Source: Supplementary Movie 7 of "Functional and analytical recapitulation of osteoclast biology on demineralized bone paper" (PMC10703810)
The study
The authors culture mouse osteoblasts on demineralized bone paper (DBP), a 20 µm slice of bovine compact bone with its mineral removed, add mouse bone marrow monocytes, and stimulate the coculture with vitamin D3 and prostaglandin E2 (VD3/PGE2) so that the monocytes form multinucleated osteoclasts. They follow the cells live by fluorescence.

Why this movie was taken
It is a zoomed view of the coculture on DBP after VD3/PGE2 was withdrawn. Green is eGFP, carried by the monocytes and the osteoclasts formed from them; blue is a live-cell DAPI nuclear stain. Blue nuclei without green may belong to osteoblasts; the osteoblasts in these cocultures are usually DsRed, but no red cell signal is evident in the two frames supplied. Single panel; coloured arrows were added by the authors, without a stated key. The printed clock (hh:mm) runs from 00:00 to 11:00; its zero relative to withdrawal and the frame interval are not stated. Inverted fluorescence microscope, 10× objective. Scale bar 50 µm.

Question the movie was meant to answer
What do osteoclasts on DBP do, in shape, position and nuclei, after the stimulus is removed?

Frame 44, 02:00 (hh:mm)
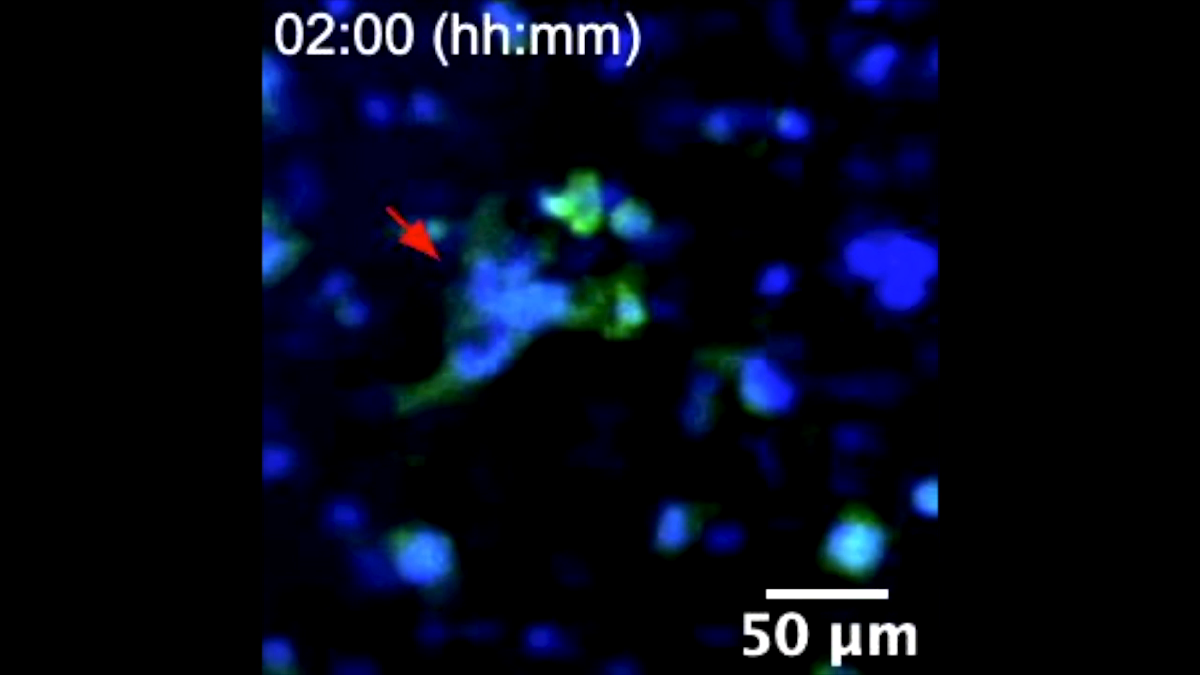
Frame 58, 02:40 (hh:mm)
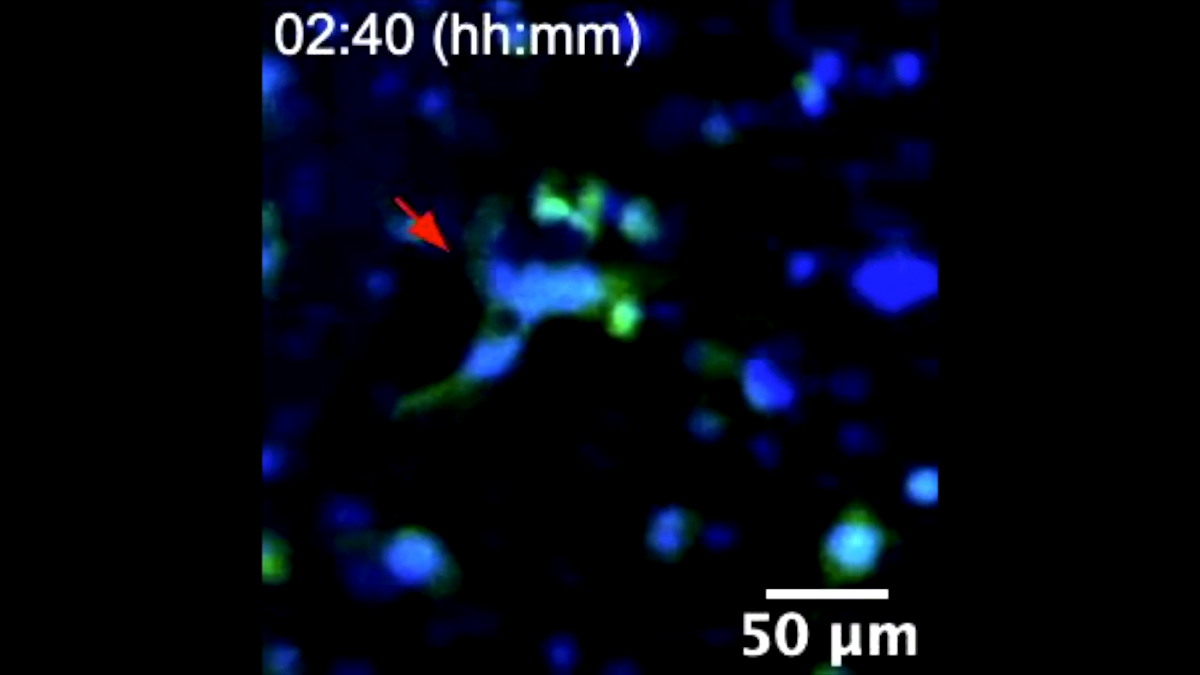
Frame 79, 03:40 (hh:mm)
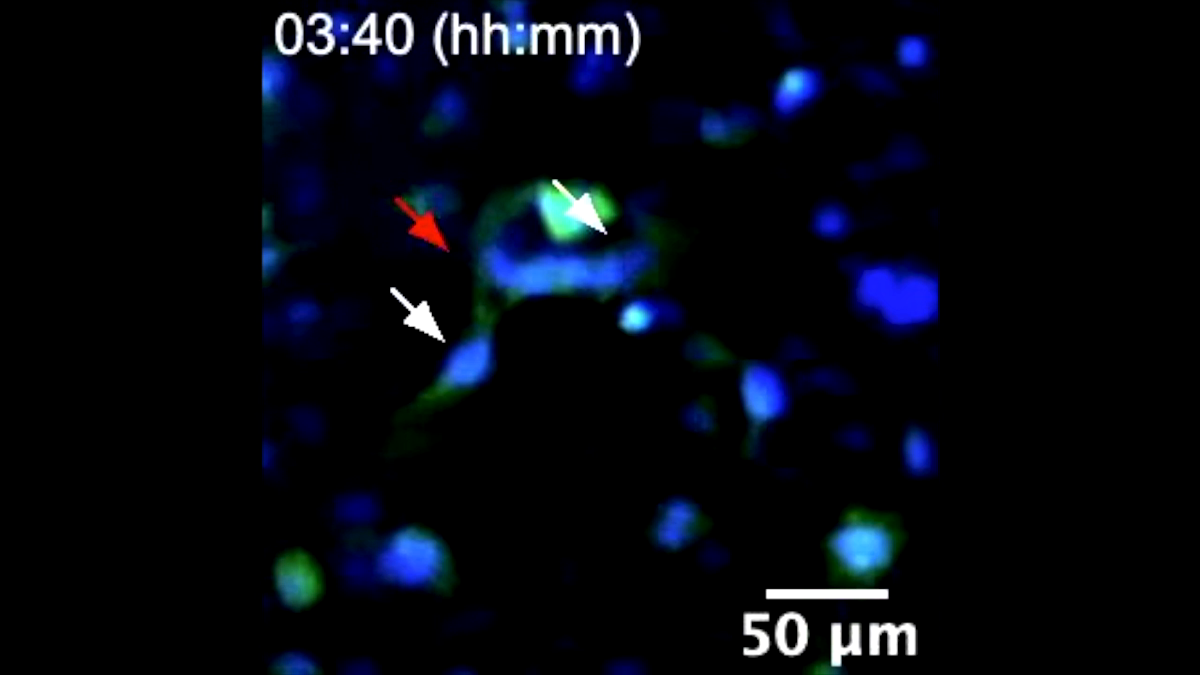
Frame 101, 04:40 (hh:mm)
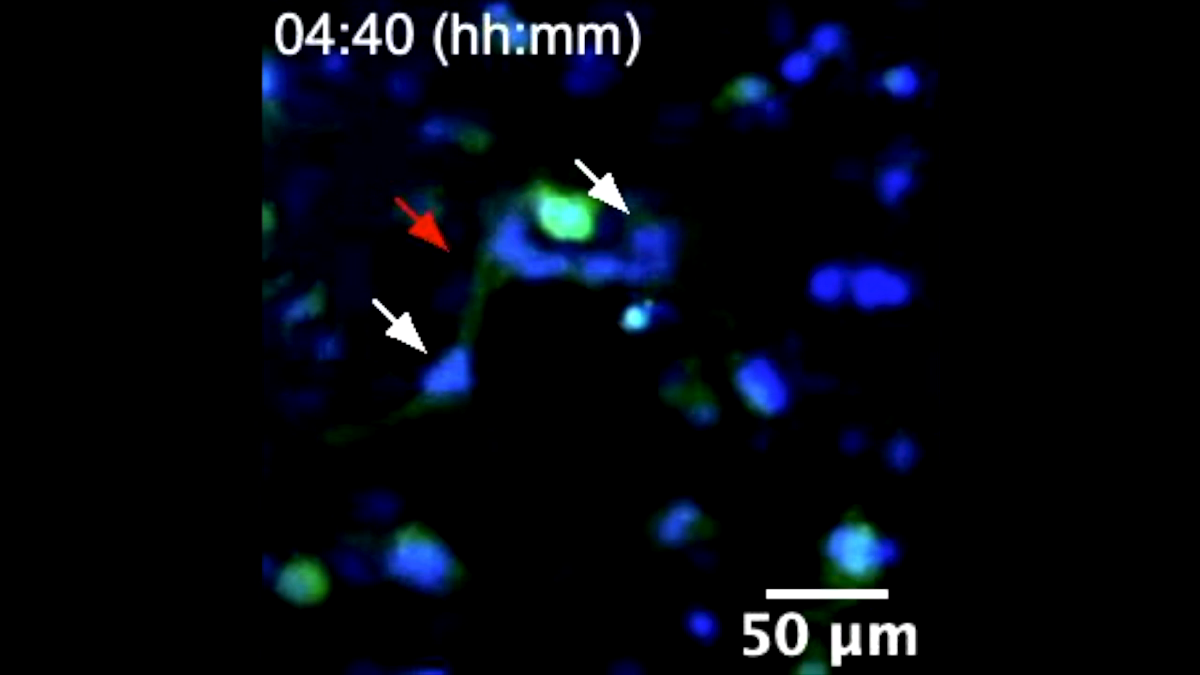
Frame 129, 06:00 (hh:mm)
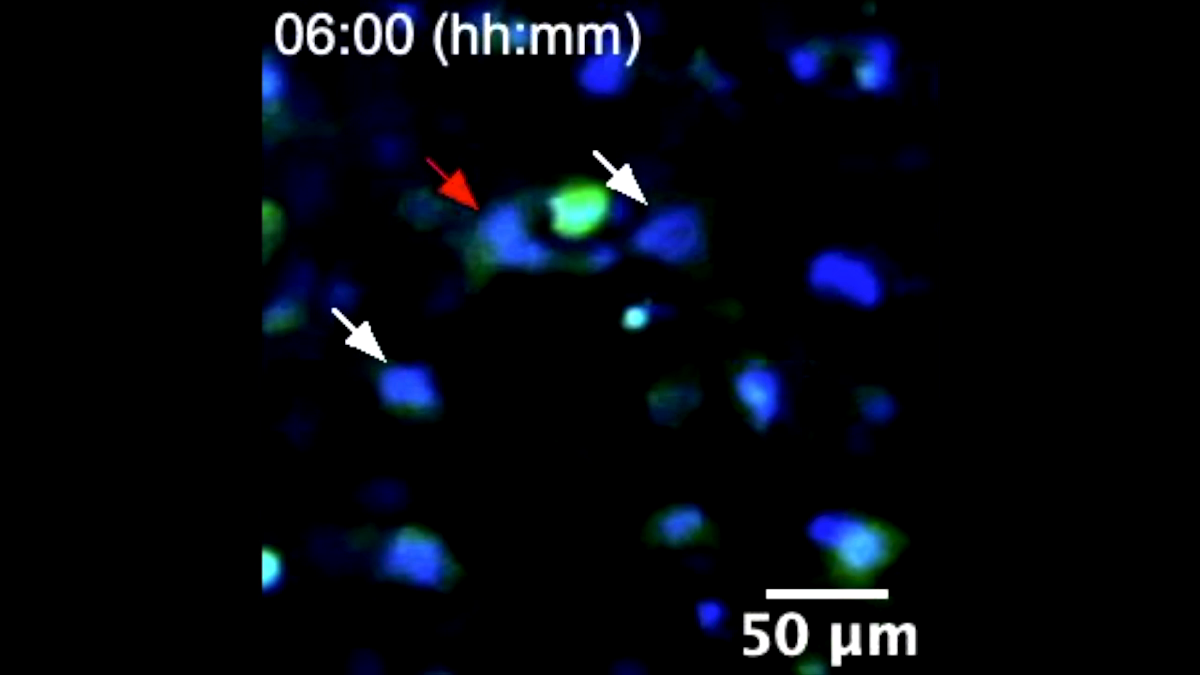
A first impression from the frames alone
DNA signal sorts into two groups about three hours before the bridge is lost. Seen: one packed DNA mass becomes lobed by 02:00 and two groups by 02:20-02:40, while broad cytoplasm still joins them. The bridge thins only afterwards, and is lost at 05:40-06:00. If severing distributed the nuclei passively, a thin neck should come first or at the same time. Known: osteoclasts can split into smaller motile cells. Inference: nuclear partitioning, or traction acting on linked nuclei, sets the fission plane in advance. The order is firm; the mechanism and its generality are not (one cell).

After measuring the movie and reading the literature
Nuclei part before a splitting osteoclast's bridge breaks
In one of the two splits of a single bone-resorbing cell, the nuclei fell into two groups about three hours before the last thread broke, but a hole was opening in the cytoplasm there at nearly the same time and the second split did not repeat the order, so it is not shown that nuclei choose where the cell divides.

The causal claim, that nuclear sorting sets the plane of osteoclast fission, could not be tested: there is no cytoskeletal label, no perturbation, and one cell. The sequence it needs, DNA gap clearly before the neck, was seen in 1 of 2 splits of that cell.

The first split fits the reader's timing. In 34 images at 20-minute spacing, the DNA link between tail and body shrinks from about 20 um at 01:40 to 11 um at 02:00 and 5 um at 02:20, and is gone at 02:40. The outer outline has no waist at 02:40; it falls below half the lobe width between 03:20 and 04:00, depending on threshold. The thread is faintly visible at 05:20 and absent at 06:00. Nuclei therefore part roughly three hours before the bridge is lost.

The link in between is not simply broad cytoplasm. From 02:20 to 03:20 a dark hole 6-13 um across lies at the DNA gap, and by 03:00 its signal is near background. With the hole left open the widest connection is 9.5 um at 02:40 and 7.6 um at 03:00; with it filled, 16-17 um. Whether this is a vacuole or a perforation cannot be told. The DNA was already lobed at 02:00, before an enclosed hole was detected, which favours nuclei slightly leading, within one imaging interval.

The second split, when the right-hand daughter leaves, does not repeat the order. From 04:00 the cytoplasm and DNA narrow together. At 04:40 the waist is about half the lobe width; the DNA gap appears between 04:40 and 05:20 according to threshold; the bridge is lost by 06:00. At the highest threshold DNA is slightly ahead, at the lowest it lags. Four other movies opened have no nuclear stain in sampled frames.

The best reading is that parts of the cell move apart carrying their nuclei, while the middle thins and breaks. Movement apart is seen; traction is inferred. DNA leaving a bridge before it breaks is expected from nuclear size and is no sign of a plan. Early blue saturation could hide lobes, and the tail group may hold only one or a few nuclei.

Fig. 6C of the source shows this cell at 0, 3 and 7 h with the groups apart at 3 h, without plotting timing. Jansen and colleagues (PMC3349023) had described nuclei-containing compartments joined by bridges that stretch and break. What remains unreported in the passages read is only the order of DNA gap and waist, and it rests on one split of two.

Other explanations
1. Nuclei are sorted first and set the split plane (reader's inference): about 0.12. For: DNA gap 02:20-03:00 and lobing at 02:00 precede an outline waist in 1 of 2 splits. Against: a hole at the same site by 02:20; the other split shows no clear order; no causal test.
2. A vacuole or opening wedges between the nuclei and starts the split: about 0.15. For: hole coincides with the gap; a hole is seen in the tail at 01:20-01:40. Against: none detected as enclosed at 02:00 when DNA is already lobed, so continuity is unproven; vacuole and perforation cannot be distinguished at 10x; no such hole was identified in the right split.
3. The tail unit was one nucleus, or a separate mononuclear cell lying against the osteoclast: about 0.1. For: DNA area equals that of neighbouring compact cells. Against: continuous green at 02:00, which does not prove one membrane.
4. Clipping or focus produces the sorting: about 0.03. For: early blue saturation. Against: the gap appears at every threshold from 60 to 180 and the groups end as separate cells.

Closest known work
Nearest: PMC3349023 (Jansen 2012; opened). Same: osteoclast compartments, each with nuclei, joined by thin bridges up to 150 um; they migrate apart, the bridge thins and breaks; splitting can be sequential. So nuclei grouped before the bridge breaks is known. Differs: the passages read make no comparison of DNA gap with neck width, and a mononuclear cell was at 98% of breaks. Left as new: only the order of DNA gap and outline waist, seen clearly in 1 of 2 splits.
PMC3397214 (reply; opened at search terms): fission duration, 1-2 h reported by correspondents; no order in the passage read.
PMC7938889 (McDonald 2021; opened): fission into motile nucleated daughters in vivo and in vitro, with a retraction nanotube; no nuclear order in the passages read.
PMC13736475 (review; opened at fission passages): calls the role of fission in skeletal physiology a gap; no order given there.

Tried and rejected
Intensity-snapped anchors gave low absolute neck widths; replaced by thickest-point or fixed anchors. Fixed-window column widths in the right split fell to zero from 04:40 because the window lost the strand; not used. Right-split values at 02:40-03:40 were not used: at 03:20 the waist ratio is 0.40 and at 03:40 it is 0.89, because the daughter lobe is not yet distinct and debris cuts the mask. Arrow masking did not change the printed ratios. Nuclear counting was rejected (clipped blue, merged nuclei). My first draft said the hole came before the DNA separated; this was too strong, since DNA lobing at 02:00 precedes detection of the hole. Searches on osteoclast fission, non-mitotic splitting and nuclear positioning found no paper on the order.

